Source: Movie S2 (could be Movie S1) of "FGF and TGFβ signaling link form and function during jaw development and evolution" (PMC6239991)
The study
The authors compare jaw form, embryonic movement, predicted mechanical load and signalling at the insertion of the jaw-closing muscle in duck and quail, which differ in whether a secondary cartilage forms there.

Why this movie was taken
It is part of the recording of natural jaw movement inside the egg. A 4 mm, 30° arthroscope with a fibre-optic light was passed through a small opening until it lay in the albumen, with the egg kept at 37.5 °C. Embryos had 15 min to get used to the light, and three 10-min videos were taken per embryo, at stages between HH32 and HH38. The view is one round colour image in ordinary light, with no fluorescent marker. No drug treatment is mentioned for these recordings. The file does not say whether this embryo is quail or duck, nor its stage. No clock or scale bar is visible in the two frames seen; playback speed is not stated.

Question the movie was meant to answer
Does the embryo move its jaw in the egg, and if so, when and for how long?

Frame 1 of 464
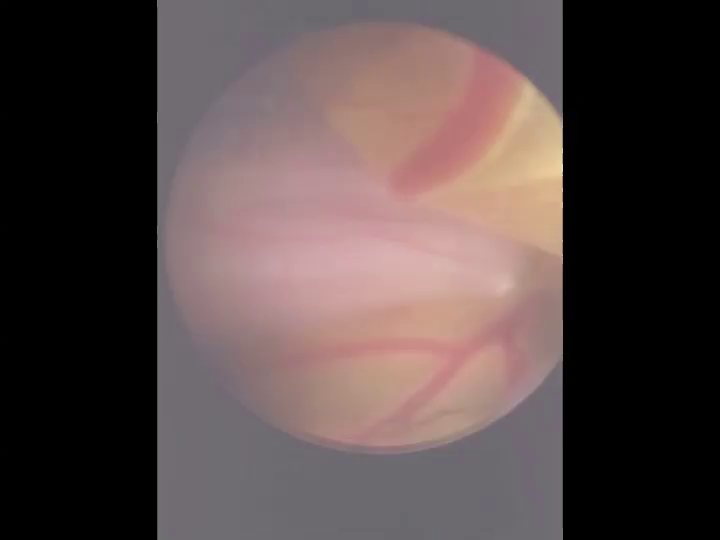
A living duck or quail embryo lies inside its egg, floating in amniotic fluid and supplied by vessels of the extraembryonic membranes that carry nutrients from the yolk and exchange gas near the shell. Blood haemoglobin gives the contrast: one wide vessel crosses beside a pale, tapering body part, and thinner vessels branch over the probable yolk on its other side. The pale tissue, finely streaked along its length and ending in a small bright tip, may be the head and beak, but a limb is not excluded, and I cannot yet separate upper from lower jaw.

From other work, embryonic movement at these stages is spontaneous: motor circuits in the brainstem and spinal cord fire in bouts separated by rest. Trigeminal motor neurons drive the jaw-closing adductor muscle, which pulls on its insertion on the lower jaw. In duck, a secondary cartilage forms at that insertion, and in quail it does not; paralysis experiments in birds show that such cartilage needs movement. The recording asks whether and for how long the jaw moves, and so when this insertion could be loaded.

For now the vessels look well filled, consistent with an intact circulation, but one frame cannot show blood flow, muscle contraction or whether the embryo is resting.

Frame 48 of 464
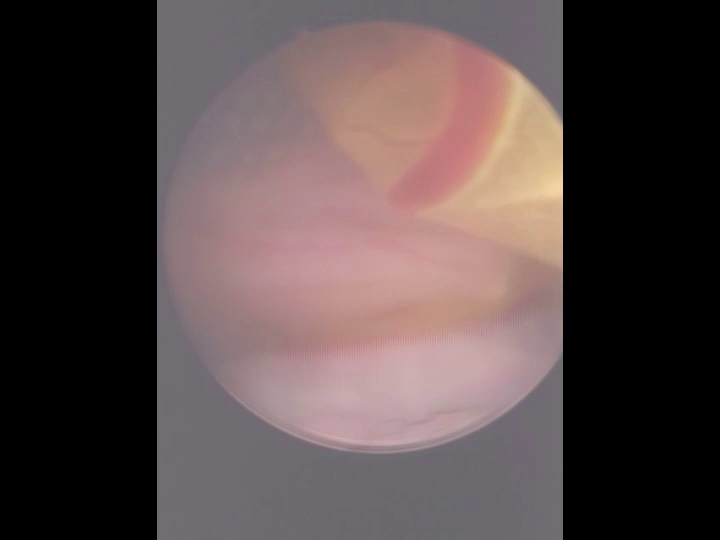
The embryo has begun to move: a broad, pale body part swings in close to the arthroscope and hides the branching vessels over the probable yolk. It arrives quickly between about frames 17 and 25, reaches farthest near 28, stays there until about 36, eases back by about 44, then advances again by frame 48, when its blurred, combed edge shows it is still moving. The wide vessel and its membranes barely shift, so this is not mainly movement of the scope, nor slow drift of the whole embryo.

A quick advance, partial withdrawal and faster second advance fit muscle contraction, probably from a spontaneous motor bout, although passive swinging by another body part or by the amnion is possible. The part could be trunk or limb; no mouth opening is visible, so this is not evidence of jaw loading.

The streaked, tapering tissue stays in place while this part swings, so the two are separate structures. Head and beak remain a possible identity for the streaked tissue.

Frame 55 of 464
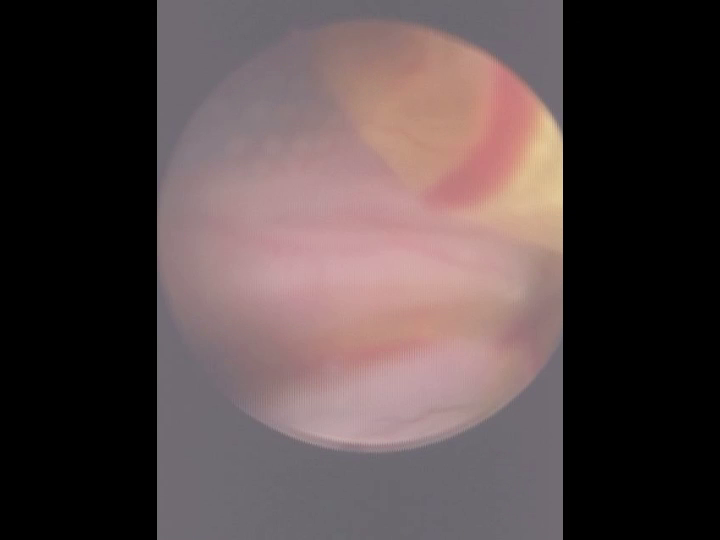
The moving body part completes a stroke: it keeps pressing toward the streaked tissue until about frames 51 to 52, then draws back from frame 53, fastest toward frame 55, with almost no hold between. Its edge tilts as it leaves, so the part swings rather than sliding straight. Approach and quick reversal suit a muscle contraction followed by relaxation or an opposing muscle, probably within one spontaneous motor bout; passive recoil in amniotic fluid is also possible.

Unlike before, the wide vessel and its membranes now shift too, so the embryo is probably stirring its surroundings, or the scope has moved slightly. Neither alone explains the part moving in a different direction.

The red strip in the widening cleft lies where a yolk vessel showed before the part arrived, so the gap is opening beside the streaked tissue, not between jaws. Faint pale spots in a row next to that tissue could be feather germs, which would support head with beak. Two fine lines run along the streaked tissue and do not part, so no jaw opening is visible.

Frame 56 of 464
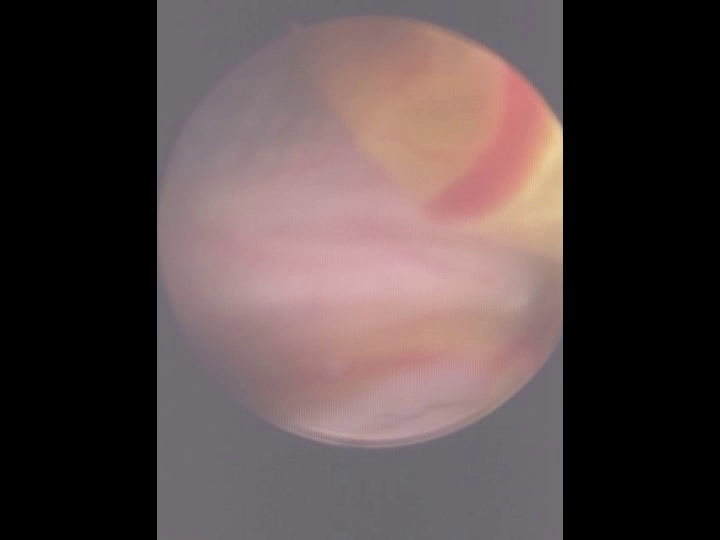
The embryo is continuing the return stroke: the moving body part draws a little farther from the streaked tissue, and more of the red yolk vessel between them is exposed. This is probably the later part of the same relaxation or opposing contraction, not a new bout. The wide vessel and the streaked tissue shift as well, so some of the displacement is shared by the whole scene, through stirred fluid or a small scope movement; the widening of the cleft is the part this cannot explain.

The gap grows more at the end away from the small bright tip, so the part is swinging about a pivot probably nearer that tip. A fine dark crease near the rim of the view does not follow the retreating edge; it keeps its place relative to the rim, so it probably lies on the scope and says nothing about the embryo. The spots I thought might be feather germs are no clearer.

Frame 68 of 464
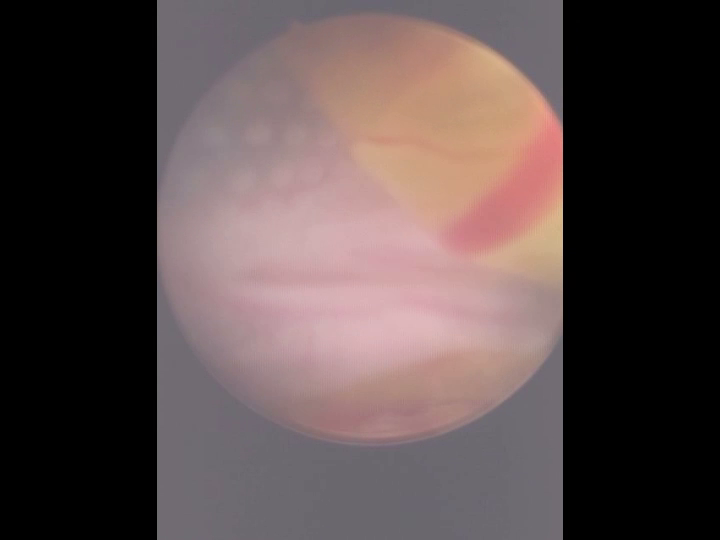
The embryo finishes the withdrawal and then moves again in smaller steps. By frame 58 the moving part has nearly left the view, uncovering a blood vessel over the probable yolk.

After a rest through frame 60, the tissues shift by frame 64, hold to 66, and are moving again at 67 to 68. The vessels go along, so part of this is drift or scope movement. However, the streaked tissue travels farther than the spotted skin, and the groove between them, a fine line until 66, darkens and begins to part at 67 to 68. One body part is therefore starting to move away from another. Depressor muscles opening a jaw could do this, as could a bending limb or passive settling.

The spots now form regular rows, strongly suggesting feather germs and placing embryonic skin here. The groove runs between this skin and the bright-tipped streaked tissue, with a reddish line, probably a vessel, along the streaked side. That layout suits a mouth between two jaws, but it has only just begun to open.

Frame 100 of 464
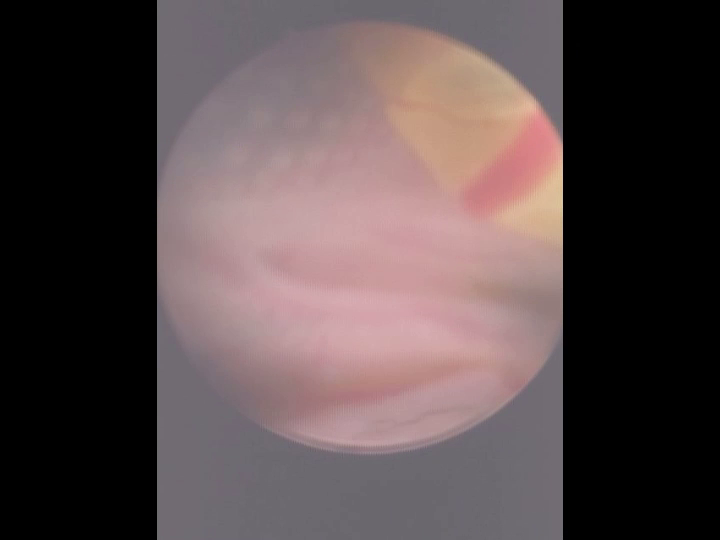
The embryo probably opens its mouth. The groove between the feather-germ skin and the streaked tissue parts in a quick step from frame 68 to about 73, while the head shifts as a whole. It then widens more slowly, the separation of streaks on the two sides growing by about 40% between 75 and 99. The resulting wedge is closed by a fold at one end and gapes toward the bright-tipped end, with reddish tissue inside, as expected of jaws hinged at the corner of the mouth with tongue or mouth lining between them. The study's companion recording shows a mouth opening with the same closed corner, tissue inside and vessel along one jaw.

The quick step suits jaw-depressor contraction; the slow widening could be weak sustained activity, relaxation of the closing muscle or passive settling. A limb folding out from the body is now less likely, although no beak tip is in view.

Between about frames 97 and 100 a pale part swings in on the streaked tissue's other side, its edge still blurred. That suggests a new fast stroke, possibly by the part that withdrew earlier, although the whole view also shifts.

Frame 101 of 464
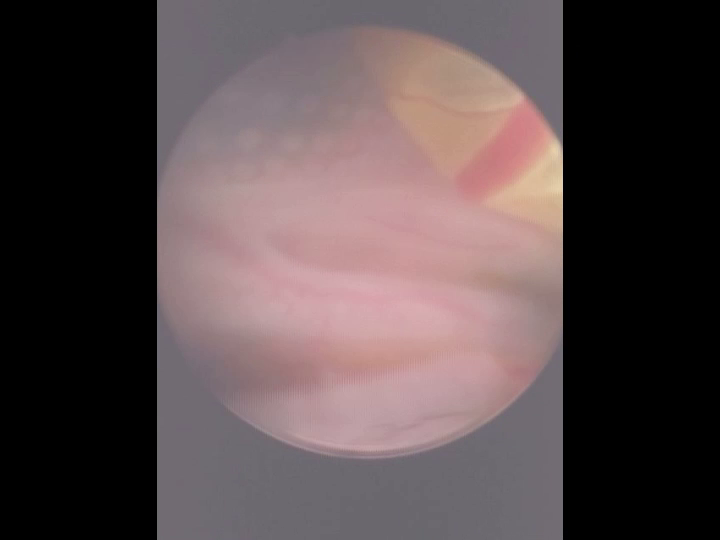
The embryo drives its moving part farther in, so the blurred edge seen last time was the start of a real stroke. The part advances toward the streaked tissue and covers the red strip, probably the yolk vessel exposed earlier. The wide vessel, feather-germ skin and streaked tissue shift the same way, so stirred fluid or scope movement explains part of this. However, the edge travels farther at the end away from the bright tip and becomes less steep, so the part is swinging, with its pivot probably toward the other end. This much movement in one frame, with a combed edge, suits a fast contraction, probably a new spontaneous burst; a passive swing remains possible.

The probable mouth beside the feather germs stays open and moves along with the tissues bordering it. This stroke therefore neither closes the jaw nor shows jaw-muscle loading.

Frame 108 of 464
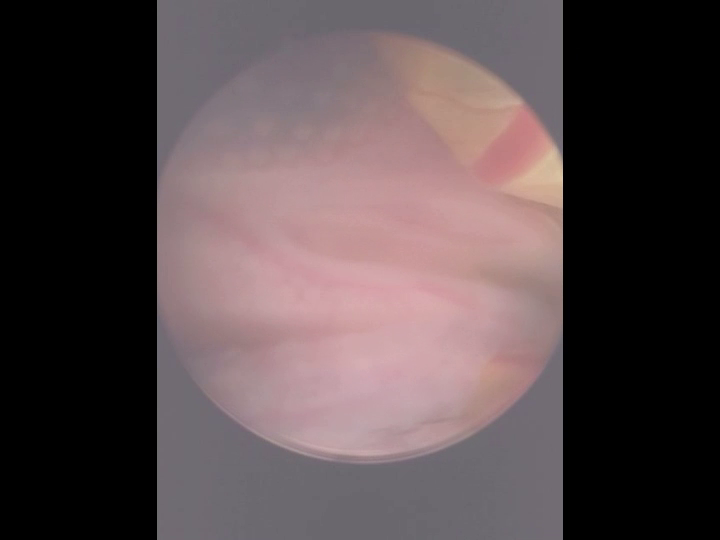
The embryo completes most of the inward stroke. The moving part advances fast through frames 101 to 103, with its combed edge fading as it slows, and by frame 105 it has narrowed the gap to a shadowed crease against the streaked tissue. It still creeps inward through frame 108, either touching or only overlapping in this view. A fast approach that slows against the neighbouring tissue repeats the pattern of frames 46 to 52. That recurrence favours active contraction in another spontaneous bout, with the slowing caused by weakening contraction or by contact; passive swinging remains possible.

As the part's near edge advances, its outline at the other end draws back and exposes probable yolk beside a red vessel. This fits a rounded part rotating as it swings, rather than simply sliding.

The wide vessel, feather-germ skin and wedge also shift together, so the stroke probably nudges the whole embryo, or the scope moved. The separation of the two jaw borders does not shrink during the stroke, so pressure from this part does not close the probable mouth.

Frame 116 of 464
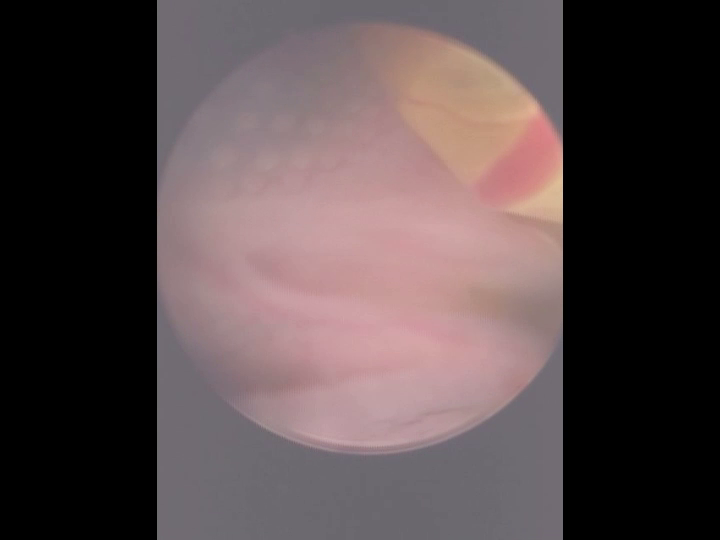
The embryo reverses the stroke: the moving part begins to withdraw at about frame 111, and the head returns with it, both faster from 113 to 116. The feather-germ skin and the corner of the probable mouth slide away from the wide vessel, exposing more yolk and vessel, so shared drift cannot explain everything; part of the shift is camera movement, since the border of the view moves too. The head rose as the part came in and falls back as it leaves, so the part was probably pushing the head and the head now recoils. A trunk or neck contraction in the same bout could do the same.

The streaked tissue follows the retreating part and covers the small yolk patch beside it. The shadow between them deepens at the end away from the bright-tipped end, where the earlier withdrawal also opened the gap, so the part is again swinging as it leaves.

The probable mouth stays open, its corner carried slightly farther than the feather germs. No closing bite is visible.

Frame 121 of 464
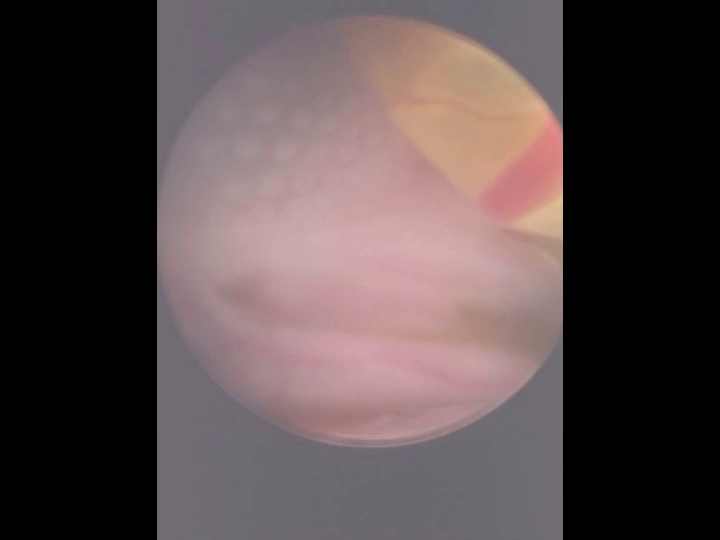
The embryo's head keeps moving back across the yolk, carrying feather-germ skin, probable mouth and streaked tissue the same way as the retreating part. They travel farther than the wide vessel, while the thin yolk vessel barely moves, so the head itself moves. Recoil after being pushed fits the shared timing; trunk or neck contraction in the same bout is also possible.

The corner of the mouth travels farther than the neighbouring feather germs, so the jaws also tilt, or the skin bends at this fold.

The moving part completes its withdrawal, shrinking by about frame 119 to 121 to a thin strip beside a broad, reddish shadow, its edge combed by motion. Relaxation or an opposing muscle could draw it back, as after the stroke near frame 52.

The mouth remains open, with pinkish tissue inside that may be tongue or mouth lining and yolk visible past its end. No bite is seen, so adductor loading is still not shown.

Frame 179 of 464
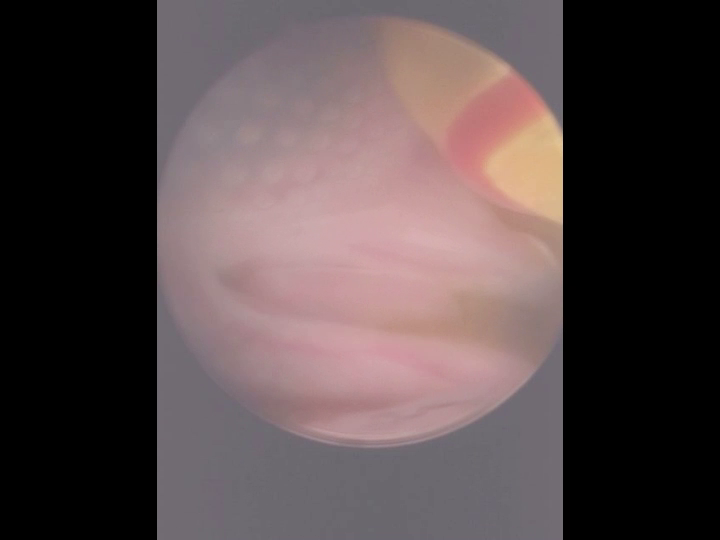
The embryo enters a quieter phase while the yolk and its wide vessel slide past it. Between frames 121 and 160 the vessel glides steadily along the body's edge, then stops; a bend emerges from behind the embryo and the thin yolk vessel leaves view. The feather-germ skin and the wedge shift only slightly, and around frame 131 the wedge moves opposite to the vessel, so scope movement cannot explain the slide. Its slow, decelerating course suggests the yolk settling after the earlier bout. Slow body rolling could also contribute, as could the amnion, whose smooth muscle contracts in other bird embryos.

The moving part is not fully at rest: it is almost hidden by frame 140, reappears by 150 to 160, then recedes slightly. This is probably a weak stroke, or the streaked tissue uncovering and covering it again.

The wedge stays open throughout, so no bite is seen. If it is a mouth, the closing muscle is not producing visible movement here, though low tension without shortening cannot be excluded.

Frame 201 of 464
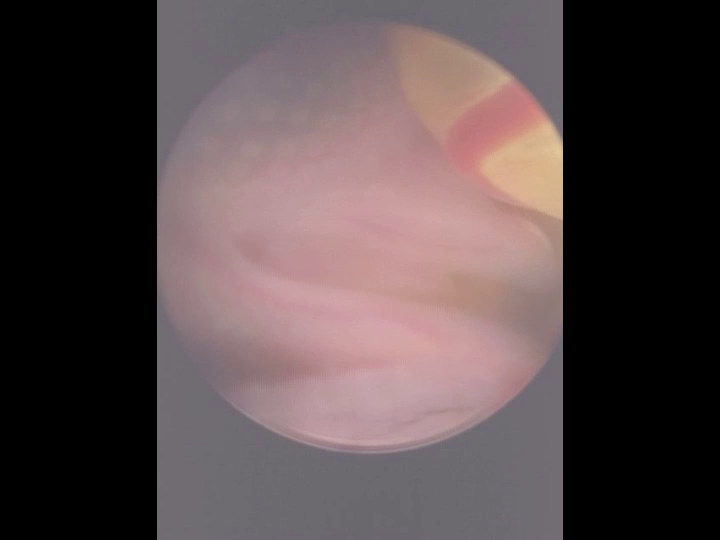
The embryo leaves the quieter phase with a new stroke. Little shifts until about frame 190. The moving part then creeps inward by 194 and accelerates, its edge blurred at 197 and 201, so the stroke is unfinished. Rest followed by rapid onset suits another spontaneous motor burst.

By 201 the feather-germ skin, probable mouth and streaked tissue have all shifted away from the moving part while the yolk and wide vessel stay almost in place, so the embryo's body moves, either pushed by the part or contracting with it.

The streaked tissue and the corner of the mouth travel farther than the feather germs and the opposite border, so the gape narrows by about a tenth. This is the first hint of partial closing, but pressure from the moving part or a tilted view could do the same. The opposite border ends in a rounded, bright-rimmed tip that is probably a beak tip, but adductor contraction remains unproven.

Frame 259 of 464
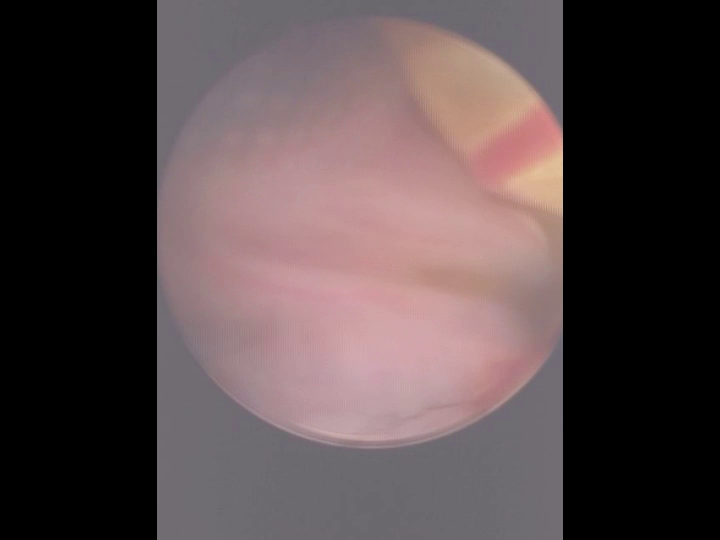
The embryo now repeats its stroke as a cycle. The moving part, already advancing last time, presses farthest in near frame 208, withdraws by 220 to 230 and reopens the shadowed gap, then advances again from about 240. By frame 259 the gap is nearly gone and blurred edges show motion continuing. Such repetition favours a spontaneous motor bout with alternating contraction and relaxation, though elastic recoil could provide the withdrawals.

The probable mouth changes in step: its gape narrows by about a quarter near 210, returns by 225, and narrows by about a third by 256. At the first narrowing both jaws shift, the streaked one about twice as far; at the second the rounded tip stays nearly in place. Shared drift therefore does not explain the closing. The streaked jaw is probably the lower one, though an upside-down head would reverse this.

However, closing coincides with the part's inward push, so a limb or the body may be pressing the jaw shut. The stroke at 97 to 110 pushed in similarly without narrowing the gape, which argues against pressure alone. Passive closing would not load the adductor insertion as its own contraction would, and these frames cannot separate them.

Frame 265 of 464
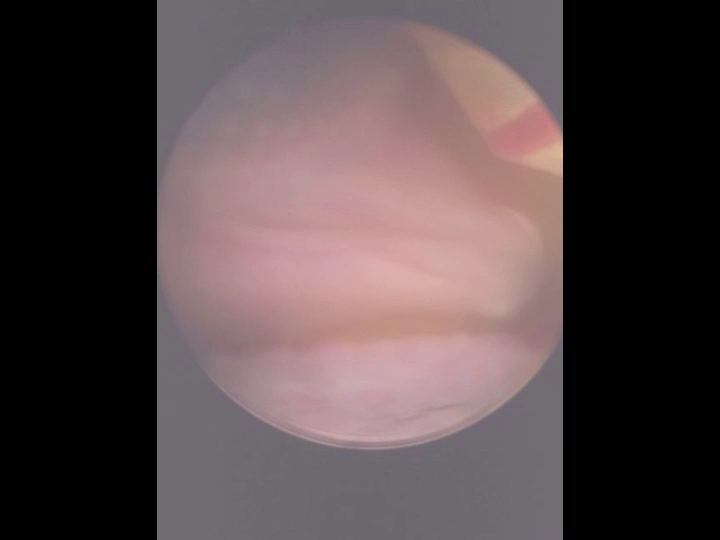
The embryo now closes its mouth. Between frames 259 and 263 the streaked jaw swings quickly toward the opposite border, and the gape shrinks to a thin crease that stays shut through 265. The opposite, bright-rimmed tip barely moves, while the streaked jaw shows its own rounded end just beside it. Two blunt tips meeting along one line fit an upper and lower jaw.

Pressure from the moving part is a weaker explanation: it lies against the jaw as closure begins, but from frame 262 a shadowed gap opens between the two just as closure finishes. Adductor contraction driven by trigeminal motor neurons is therefore the likeliest cause, and would load its insertion. Contact, head rolling or elastic recoil remains possible, since the yolk and wide vessel also shift relative to the head.

Which jaw is which is not certain. A vessel runs along the streaked jaw, as along the lower jaw in the study's companion recording, but its bright outer tip could be the egg tooth, which forms on the upper bill (PMC11777486).

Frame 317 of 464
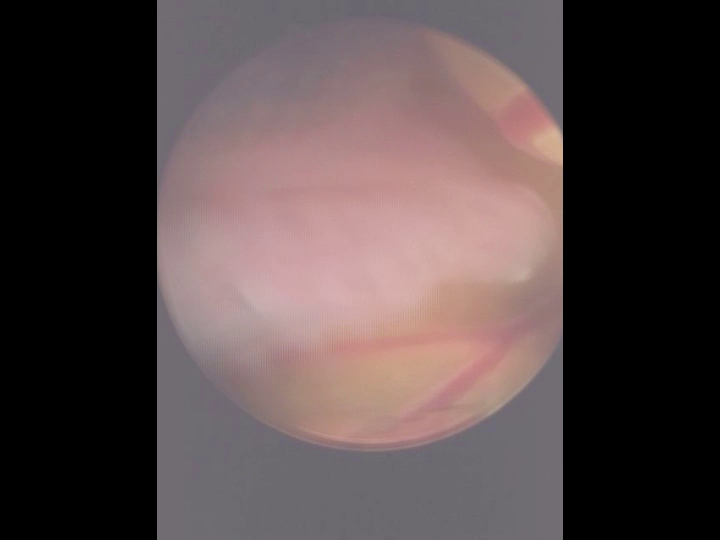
The embryo swings its moving part across the front of its face, which makes a limb (wing or leg) the likeliest identity. By frame 274 this part overlaps the probable lower jaw, and its blunt free end and far edge are in view, with yolk and two vessels uncovered beyond it. It sweeps further over the jaw, fastest at about 284 to 287, its mottled surface replacing the streaks, and holds through 308. By 317 it moves again, its combed edge advancing back over a yolk vessel. Sweep, hold and renewed stroke fit limb muscles working in another spontaneous bout, while the yolk vessels stay almost still.

The part lies nearer the scope than the jaw, so it need not touch the face, and some apparent contacts may have been overlap.

The mouth crease stays thin through 282, with no reopening, so the jaw probably rests closed; sustained adductor tone is possible but invisible. After that the limb hides most of the mouth, so jaw movement, and any load on the adductor insertion, cannot be judged.

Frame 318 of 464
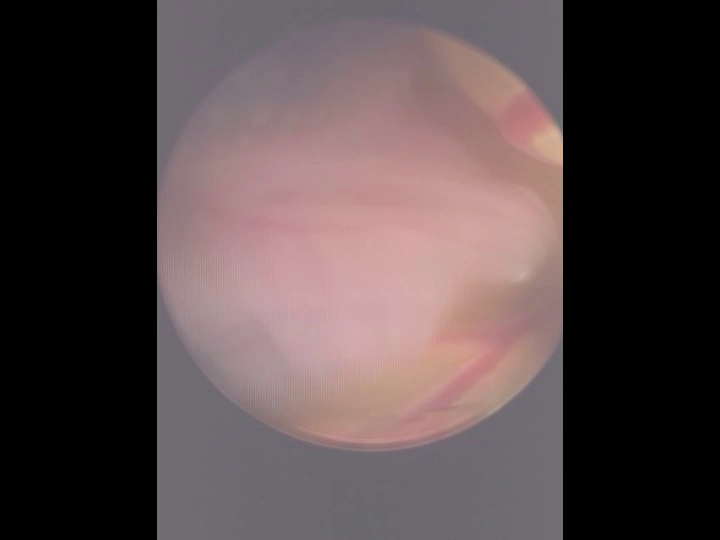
The embryo continues the limb's fast return stroke, drawing it away from the face and farther over the yolk. In this single frame step the limb's combed edge covers most of the near yolk vessel that was still exposed at 317, and an oblique crease on its surface travels the same way. The other yolk vessel, the wide vessel and the bright jaw tip stay almost still, so the limb moves on its own rather than with the scope or the egg contents. This speed suits active contraction of limb muscles in the same motor bout, though recoil after the long hold is possible.

As the limb retreats, the mouth returns to view as a brownish slit, with the reddish line of the jaw vessel beside it. The slit is spindle-shaped, broadest between the corner and the beak tips and tapering toward both, and the tips stay together. A jaw dropping on its hinge should gape most at the tips, so this looks like a resting mouth rather than a new opening, and the movement is not evidence of load on the adductor insertion.

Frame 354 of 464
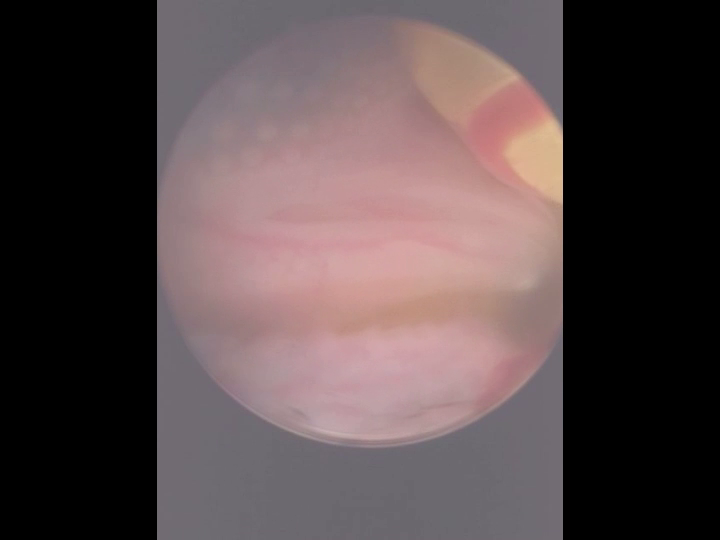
The embryo finishes the limb's return stroke and settles into a rest phase. Between frames 318 and 324 the limb clears the face, exposing the probable lower jaw's free edge and a shadowed strip of probable yolk. It then stays off the jaw to 354, easing only slightly farther back while its end covers the remaining near yolk vessel. The limb's margin carries a row of small bumps, probably feather germs, which favours a wing; in duck, feather rudiments line the wing edge at HH34 (PMC12167807). A fast stroke followed by quiet again fits a motor bout ending.

The jaw does not open when the limb leaves. The narrow mouth slit, and the branching vessel that runs beside it along the jaw, keep almost the same shape and spacing. This argues against the limb holding the mouth shut: the jaw rests nearly closed by itself, by passive tissue stiffness or low adductor tone, with no visible contraction loading the insertion.

Meanwhile the wide vessel and its yolk glide slowly toward the beak, narrowing the gap beside it, while the feather germs and jaw shift less. As after the earlier bout, yolk settling, slow head rolling or amnion contraction could cause this.

